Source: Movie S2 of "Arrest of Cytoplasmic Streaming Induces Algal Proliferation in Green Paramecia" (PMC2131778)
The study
Paramecium bursaria is a ciliate that carries several hundred endosymbiotic green algae in its cytoplasm. Cytoplasmic streaming is the flow of cytoplasmic granules and algae around the inside of the cell. The authors use video-microscopy, algal counts and drug or pressure treatments to ask what streaming does for the cell and its algae.

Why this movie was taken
It shows the drug-treatment part of the study. One green P. bursaria at interphase (not dividing) is filmed in 6 µg/ml nocodazole, a microtubule drug; in the methods it is added in DMSO (final 1%). Single panel, colour light microscopy, no fluorescent marker; the green colour comes from the algae. The methods add carmine powder so that ingested particles can be followed, but the caption does not say whether this cell contains any. There is no untreated cell in this movie. The strain, time after drug addition, frame interval, playback speed and scale are not given; there is no printed clock or scale bar. About half of the frames are duplicates.

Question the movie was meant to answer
How do the cytoplasmic contents, including the algae, behave over time in an interphase cell in nocodazole?

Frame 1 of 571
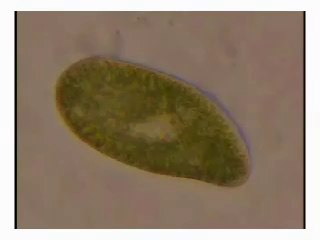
This *Paramecium bursaria* is a single cell that houses several hundred photosynthetic algae, each, from other work, enclosed in its own host-derived perialgal vacuole. Other work also finds algae attached just beneath the cortex, next to host mitochondria (PMC9151773). In the untreated interphase cells filmed for the same study, the deeper cytoplasm carries granules and algae around the cell, while the outermost row of algae and a pale central area hardly move. That flow could mix nutrients and gases and redistribute the algae. Nocodazole blocks tubulin polymerisation and so depletes dynamic microtubules, usually sparing the stable ones in cilia. The test is therefore whether streaming depends on the dynamic pool, either as a track for motors or as a scaffold that organises the flow.

At this moment the cell is intact and keeps its elongated form, with a smooth pellicle, so the drug has not visibly collapsed the cortex. Chlorophyll-bearing algae pack most of the cytoplasm, leaving a thin alga-poor rim at the surface. They are also excluded from a pale central region, probably the macronucleus, although a vacuole is possible. The narrower end, beside a shallow indentation that may mark the oral side, is probably anterior.

One frame cannot show whether the contents are flowing. Without a DMSO-only cell, any change or arrest cannot be assigned to microtubule loss from this movie alone.

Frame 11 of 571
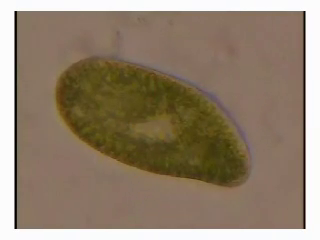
Over this short interval the cytoplasm shows no detectable circulation. The same clusters of algae stay in register with the cortex at the broad end and along the flank, and the pale central region keeps its shape and place among them. The algae next to the cortex are weak evidence, because in the study's untreated interphase cells the outermost row hardly moves while the deeper cytoplasm flows past it. The deeper algae, which do travel in those cells, are the better test, and they show no shared displacement here. That fits a stalled or very slow flow, as expected if streaming needs dynamic microtubules. However, about half of these frames are duplicates and the real time between them is unknown, so normal but slow streaming could also look this still, and compression could hide small jostling of single algae.

The cell also neither swims nor rotates, so it is probably held in place or has weak ciliary beating; the cilia are not resolved. Its fixed outline makes a useful reference: any later shift of algae relative to the cortex will be real internal transport, not whole-cell movement.

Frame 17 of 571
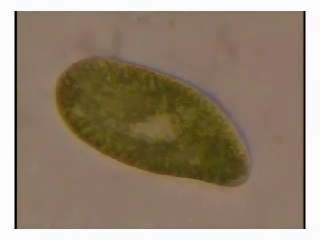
The cytoplasm still shows no detectable circulation. Algal clusters along both flanks and at the narrow end keep their places relative to the cortex, and neighbouring algae show no shared displacement. The algae neither spread into nor retreat from the thin clear cap at the narrow tip, so the boundary between the alga-filled interior and the alga-poor cortex is holding. The slightly crisper algal texture comes from image compression, not from algae regrouping.

The pale central region also keeps its outline, without the swelling or sudden collapse of a contractile vacuole. That fits the macronucleus a little better, but the interval is probably too short to exclude a vacuole between contractions.

The stillness remains compatible with nocodazole having removed microtubules that drive or organise streaming. These few frames add little real time, though, so a slow flow is still possible.

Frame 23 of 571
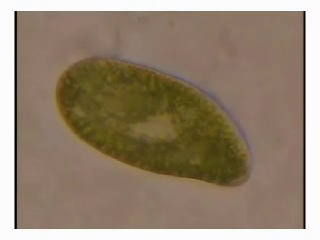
The cytoplasm stays put over this interval. Algae lining the flank near the broad end hold their spacing beneath the cortex, and a small, rounded pale body between them and the pale central region, possibly a food vacuole, keeps its position too. Bulk streaming should carry such a body along with the surrounding algae, so its stillness suggests that the deeper cytoplasm, and not just the layer next to the cortex, has no detectable flow. The slight changes in algal texture are no larger than the compression flicker and do not show algae moving independently.

The cell keeps its outline and the pale central region keeps its shape, so neither contraction nor swelling is stirring the contents. Arrest after loss of dynamic microtubules remains plausible, but the interval is still too short to separate it from slow streaming, and a DMSO effect cannot be excluded.

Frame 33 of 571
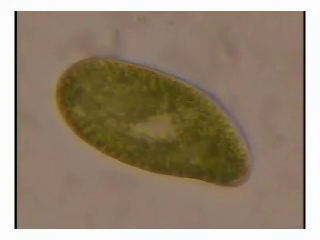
The cytoplasm still shows no net transport. Algae beneath the cortex at the broad end and along the oral-side flank keep their order and spacing, and the small pale bodies just inside them stay beside the same neighbours. The small differences in algal texture come and go like compression flicker, so they reveal neither a slow creep around the periphery nor algae moving singly. The contents therefore behave as one stationary mass over this interval, consistent with lost streaming after microtubule depolymerisation, but the unknown time base still allows a slow flow.

The pale central region also persists, but its angular, wedge-like outline is less typical of the smooth, ovoid macronucleus than I suggested earlier. A smoother, dimmer oval area beside it, toward the broad end, is another candidate, and the pale wedge could be a vacuole or simply an alga-free pocket of cytoplasm. Its persistence does not show that streaming has stopped: an untreated interphase cell in the same study keeps a similar pale central area while dark bodies are carried past it. A fixed obstacle such as the macronucleus would behave this way.

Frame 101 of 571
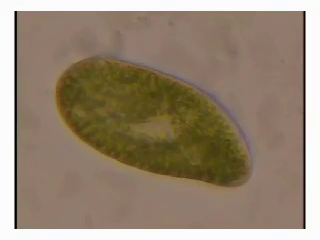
The cytoplasm still does not circulate, even over this longer interval, but its deeper part in the broad half is not completely still. The texture there gradually becomes patchier, with a small dark body and paler streaks now visible near the wedge. The change builds up over the interval, while the narrow half, the wedge and the flanks change much less. It is local and shares no clear direction, so slow jostling of algae and vacuoles explains it better than organised flow; a slight focus drift at this depth could also contribute. The oval area I proposed as a macronucleus is now less uniform, which weakens that identification unless algae overlie it.

The algae lining both flanks stay in register with the cortex, and the pale wedge remains at the same place in the cell with an unchanged area. These features also persist in the study's untreated streaming cells, so the case for arrest or very slow flow rests on the deep contents, which shift far less here than in those cells over the same number of frames, although this movie's real time is unknown.

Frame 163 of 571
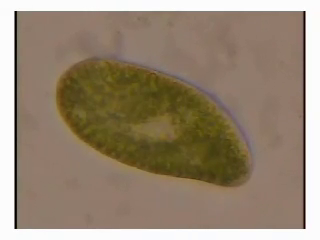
The inner cytoplasm still shows no organised flow. The small dark body in the broad half, perhaps food-vacuole contents, works as a natural tracer: it stays beside the same pale neighbours and keeps its distance from the cortex and the wedge throughout. In the study's untreated interphase cells, dark bodies like this are carried far across the cell within a similar number of frames, so its stillness is more telling than that of the algae under the cortex. The unknown playback speed still limits that comparison.

The patchy streaks near this body blend into a finer algal texture. This continues the slow, local change of the deep broad half; the narrow half and the flanks change less. Some detail is lost to compression, but small rearrangements of algae and vacuoles probably persist without adding up to transport.

The wedge persists without filling or emptying, so nothing here supports a cycling contractile vacuole. Its survival as an alga-free area says little about flow, because a pale central area also survives in streaming cells. The picture fits streaming lost with dynamic microtubules, but the unknown time base and missing DMSO control leave the rate and cause open.

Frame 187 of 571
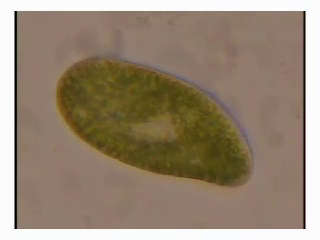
The cytoplasm shows no detectable change in its organisation over this short interval. The dark body in the broad half stays beside the same pale neighbours and keeps its distance from the wedge, and the row of algae beneath the adjacent cortex keeps its order. The algal texture sharpens slightly, but with no consistent direction and no more than the flicker between neighbouring frames, so it is not evidence of flow.

The algae also neither clump nor pull away from the cortex. Loss of streaming, if that is what nocodazole has caused, has therefore not visibly disrupted their distribution so far. The outermost algae are probably held in place anyway: in other work, perialgal vacuoles attach beneath the cortex next to host mitochondria (PMC9151773). Deeper algae have no such known anchor, so close packing or a gel-like cytoplasm may hold them once bulk flow is absent. The interval adds little real time, so very slow transport remains possible.

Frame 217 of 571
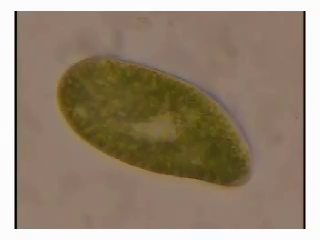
The cytoplasm still shows no organised transport. The wedge keeps its position and shape, the pale body near the broad end stays at the same depth beneath the cortex, and the algae along the adjoining flank keep their order. These structures may be anchored, since a pale central area and the outermost algae also stay put in the study's streaming cells. The freer contents of the deep broad half change a little in fine arrangement, more than those of the narrow half, but without a shared direction, so slow local jostling is likelier than flow.

The dark body in the broad half fades where it lies and is hard to distinguish at the end. It never drifts toward the wedge or the cortex, so streaming did not carry it off. Algal detail and the background soften together at the last step, so recompression is the likeliest cause, although a small sinking or rotation of a vacuole cannot be ruled out. Even so, a body deep in the cytoplasm tests for flow better than the wedge or the flanks do. Arrest or very slow flow remains the best reading.

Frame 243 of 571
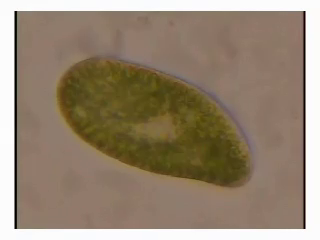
The cytoplasm still carries nothing along. The wedge keeps its place, the algae beneath the flank near the narrow end keep their spacing from the cortex, and a small pale patch deeper in that end stays beside the same darker algal cluster. The patch is the most useful of these, because it lies at a depth where untreated cells show flow. Front and rear halves thus share the same lack of net transport, which argues against a residual stream confined to one end.

The dark body in the broad half becomes visible again at its old position beside the wedge. Its fading at frame 217 was therefore probably loss of image detail rather than sinking or rotation of a vacuole.

The wedge's tapered end looks softer as the algal texture around it is redrawn, but the alga-free area keeps the same length and area, so algae have not moved into it. Arrest or very slow flow remains the best reading, with its cause untested here.

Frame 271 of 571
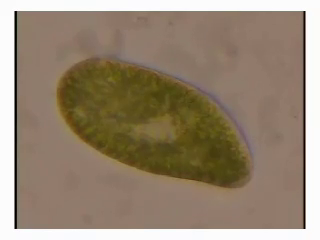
The cytoplasm remains without detectable transport. The wedge stays at the same depth in the cell, the dark body beside it keeps its place, and the pale patch in the narrow half stays next to its darker algal cluster. The algae also continue to stop at the same boundary beneath the clear cap at the narrow tip. The dark body and the pale patch lie in the deeper cytoplasm of opposite halves, where untreated cells show flow, and both stay fixed relative to the cortex. Slow circulation would have to be very slow to escape notice, although the real time covered is unknown.

The wedge neither gains nor loses area, so algae are not moving into or out of it. Algal contrast around the wedge sharpens and softens without a shared direction.

The outline and pellicle also remain intact, so gross cell collapse does not explain the stillness. Loss of dynamic microtubules remains a plausible cause, but DMSO or immobilisation could contribute.

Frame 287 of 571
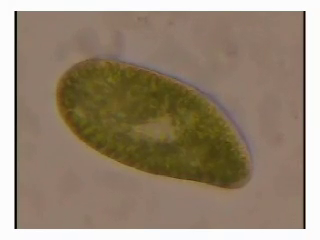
The cytoplasm again moves nothing detectably. The wedge keeps its place and blunt front toward the narrow half, the algae between it and the adjacent flank keep their arrangement, and the clear cap at the narrow tip gains no algae. Layers beneath the cortex and deeper in the cell therefore still behave as one stationary mass, as expected if nocodazole has removed the microtubules that drive or organise streaming.

The dark body in the broad half blends into the surrounding algae again without shifting first. It has now faded and returned at one spot, so this second fading is more likely lost image detail than transport, and the body remains a weak landmark.

The interval is short and adds little real time. It supports arrest or very slow flow, but says nothing new about whether the cause is microtubule loss, DMSO or immobilisation.

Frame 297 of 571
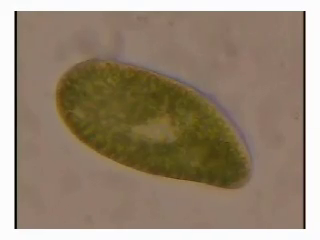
The cytoplasm shows no detectable transport over this short interval. A bright cluster of algae beneath the flank near the broad end stays with the same neighbours, the row of algae along the opposite flank keeps its order, and the wedge neither shifts nor fills. These places are poor tests of streaming. In the study's untreated cells the outermost algae and a pale central area hardly move, while the stream runs between them. In this cell that intermediate cytoplasm also shows no shared displacement along either side.

Algal detail softens across the whole broad half in one early step and then barely changes. Flow would displace algae progressively, so this is an image refresh rather than mixing. Compression may also hold texture artificially still between refreshes, so deep landmarks that persist across several refreshes are the better evidence for arrest or very slow flow. The interval adds little to the case for microtubule loss as the cause.

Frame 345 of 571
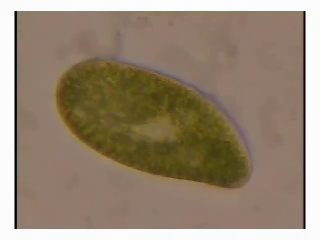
The cytoplasm still shows no net transport over this somewhat longer interval. The wedge keeps its position and blunt front. At the narrow end the algae stop at the same edge beneath the clear cap, and those along the adjacent flank keep their spacing from the cortex. The inner cytoplasm should turn back at this tip if it were circulating, so the absence of any shared displacement there argues against even a local residual stream.

The dark body in the broad half is visible again at its old site as algal detail sharpens, which supports lost image detail as the reason for its fading. It lacks the hue of the algae, so it is probably a food vacuole, although whether it holds carmine is uncertain. In other paramecia, streaming normally carries food vacuoles around the cell; this one apparently stays put.

The pale patch in the narrow half becomes less distinct without shifting, so it is a weaker landmark than I implied. Arrest or very slow flow remains the best reading, with its cause still untested.

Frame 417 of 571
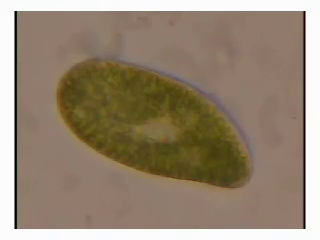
The cytoplasm still has no organised stream over this longer interval. The pale body near the broad end stays at the same depth beneath the cortex and the wedge keeps its place, but both could be held there even if the cytoplasm flowed. The deeper contents of the broad half tell more: their fine arrangement changes slightly, more than that of the narrow half or the cortex, yet nothing is carried around the cell. Slow local jostling of algae and vacuoles without a driven flow would look like this, as expected if nocodazole has removed the microtubules that power or organise streaming, though a gel-like cytoplasm or a slight focus drift could also contribute. A tiny granule on the wedge's edge is too faint to serve as a tracer.

The dark body in the broad half loses its distinct tint and blends into a greyish streak at the same site. Its hue is therefore unreliable, and I leaned too far toward a food vacuole at frame 345. The pale patch in the narrow half becomes clearer again without shifting, so its earlier fading was not transport.

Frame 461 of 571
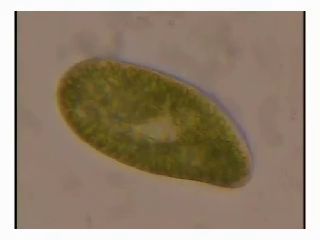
The cytoplasm still shows no net transport. The wedge keeps its place, along with the narrow pale spur that reaches from it toward the opposite flank. The pale body near the broad end stays at the same depth beneath the cortex, and the greyish streak between them keeps its distance from both. Flow close to the spur would probably bend or shear so thin an alga-free strip, so its unchanged form gives modest support for neighbouring layers of cytoplasm not sliding past one another. This remains compatible with nocodazole having removed the microtubules that drive or organise streaming.

The tiny granule on the wedge's edge fades without first moving, which fits lost image detail better than transport. The fine arrangement of algae in the deep broad half also differs slightly from the start of the interval, again more than in the narrow half and without a direction. The cell interior is therefore probably not frozen; small local movements may continue while bulk circulation is arrested or very slow.

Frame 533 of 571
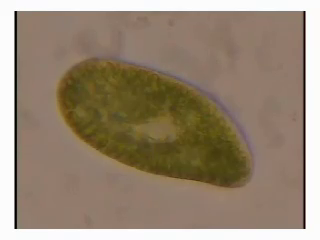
The cytoplasm still shows no net transport over this longer interval. The wedge and the pale body near the broad end stay the same distance apart and at the same depth beneath the cortex, and algae along the adjacent flank keep their order. The greyish streak between them sharpens into the dark body again at its old site, so local contrast is changing, not position.

The pale spur from the wedge keeps its place and stays traceable, only slightly fainter at the end, so algae have not closed over it. Between these fixed features the fine arrangement of the deep broad half continues to change a little, without a common direction. That is more like jostling in place than circulation.

If bulk streaming is truly arrested, exchange between algae and host cytoplasm would probably rely more on diffusion and such local movement. Loss of dynamic microtubules remains a plausible cause, but the time base and a DMSO control are still missing.

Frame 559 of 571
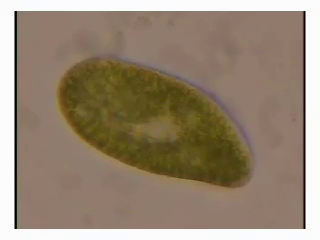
The cytoplasm remains without detectable transport. The wedge, the pale body near the broad end and the algae beneath the adjacent cortex keep the same spacing, and the dark body deeper in the broad half dims at its usual site without moving away. The wedge's margin softens without algae entering it, since its area does not change. Both changes fit lost image detail better than movement. The pale spur also remains clear where it lay before.

No contractile vacuole has visibly filled and emptied so far, so the cell offers no physiological clock for how long this stillness lasts; the vacuoles may simply lie out of focus. Arrest or very slow flow is what an interphase cell should show if streaming needs dynamic microtubules. Untreated interphase cells in the same study do stream, which makes interphase itself an unlikely explanation, but this cell alone cannot separate nocodazole from DMSO or immobilisation.

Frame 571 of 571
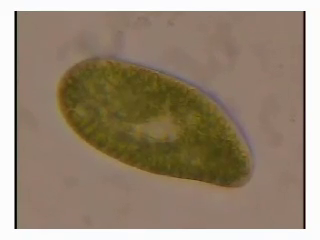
The cytoplasm ends the movie without bulk transport. The wedge and its spur, the pale body near the broad end and the row of algae beneath the adjacent cortex all keep their relative positions over this short interval. The dark body briefly sharpens and then blends into its surroundings at the same site, which again fits changing image detail rather than movement.

Across the whole recording, no landmark has been carried around the cell, while the cell has stayed intact and its algae evenly packed. The deep cytoplasm of the broad half is the exception to complete stillness: its fine pattern has slowly become a different one, while the cortex and the wedge are almost unchanged. This change accumulates without a common direction, so it is probably slow local rearrangement, although a gradual focus drift cannot be excluded. It resembles the dividing cell filmed for the same study, whose streaming stops while particles oscillate locally, and not the untreated interphase cells, whose deep contents are replaced within far fewer frames. Bulk streaming is therefore arrested or too slow to see, as expected if dynamic microtubules drive or organise the flow. The algae apparently need no continuous streaming to stay dispersed over this period, whose real length is unknown. Attributing the arrest to nocodazole would require a DMSO-only cell filmed on the same time base, ideally with washout.

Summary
In untreated interphase *Paramecium bursaria* filmed for the same study, the deeper cytoplasm circulates and carries dark bodies, granules and algae. The outermost algae and a pale central area hardly move. Nocodazole depletes dynamic microtubules, so the test is whether they drive or organise this flow. In this cell no circulation is detectable from frame 1 to frame 571 (real time unknown). Flank algae, the central alga-free wedge, its spur and the pale body near the broad end keep their places, but such features could stay put even in a streaming cell. The informative part is the deep cytoplasm. The dark body in the broad half fades and returns at one site (frames 217–243 and 287–345), and the pale patch in the narrow half does not travel. The fine pattern of the deep broad half does change slowly and without direction: its similarity (pattern correlation) falls from 0.94 across 24 frames to 0.54 across 480, while the flank stays at 0.98–0.99. Slow local jostling probably explains this; focus drift is possible. The cell stays intact, does not swim, and its algae remain dispersed.

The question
In this interphase cell in nocodazole, bulk streaming is arrested or too slow to detect, with slow local rearrangement probably continuing deep in the broad half. Comparing the deep contents at frames 1, 101, 243, 417 and 571 shows this best. Across 192 frames, mid-depth cytoplasm keeps a similarity of 0.88 here, against 0.51 and 0.66 in two untreated interphase cells and 0.87 in a dividing cell whose streaming has stopped. The frames may not represent equal real times in all movies, so the comparison is strong for fast streaming but weaker for slow flow. Movement of single algae is not resolved. It does not show that microtubule loss is the cause. That needs a DMSO-only cell on the same time base, and preferably washout.

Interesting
First, the deep broad half slowly rearranges while the cortex and wedge do not. Thermal or residual motor-driven jostling may survive without streaming, or the focal plane may drift. Confidence is high for the change in pattern, low for its cause. Timed focal stacks and tracking of labelled vacuoles would test this.

Second, the wedge keeps the same area and length throughout, and an untreated streaming cell also keeps a pale central area. It may be, or surround, the macronucleus, which would act as a fixed obstacle to flow; a vacuole is less likely because it never fills or empties. Confidence is high for persistence, low for identity. A DNA dye would test this.

Third, the outermost algae stay in register here and also nearly so in streaming cells. This fits other work in which perialgal vacuoles attach beneath the cortex next to host mitochondria (PMC9151773), so streaming may mainly move the deeper algae. Confidence is moderate. Tracking algae by depth in treated and untreated cells would test it.

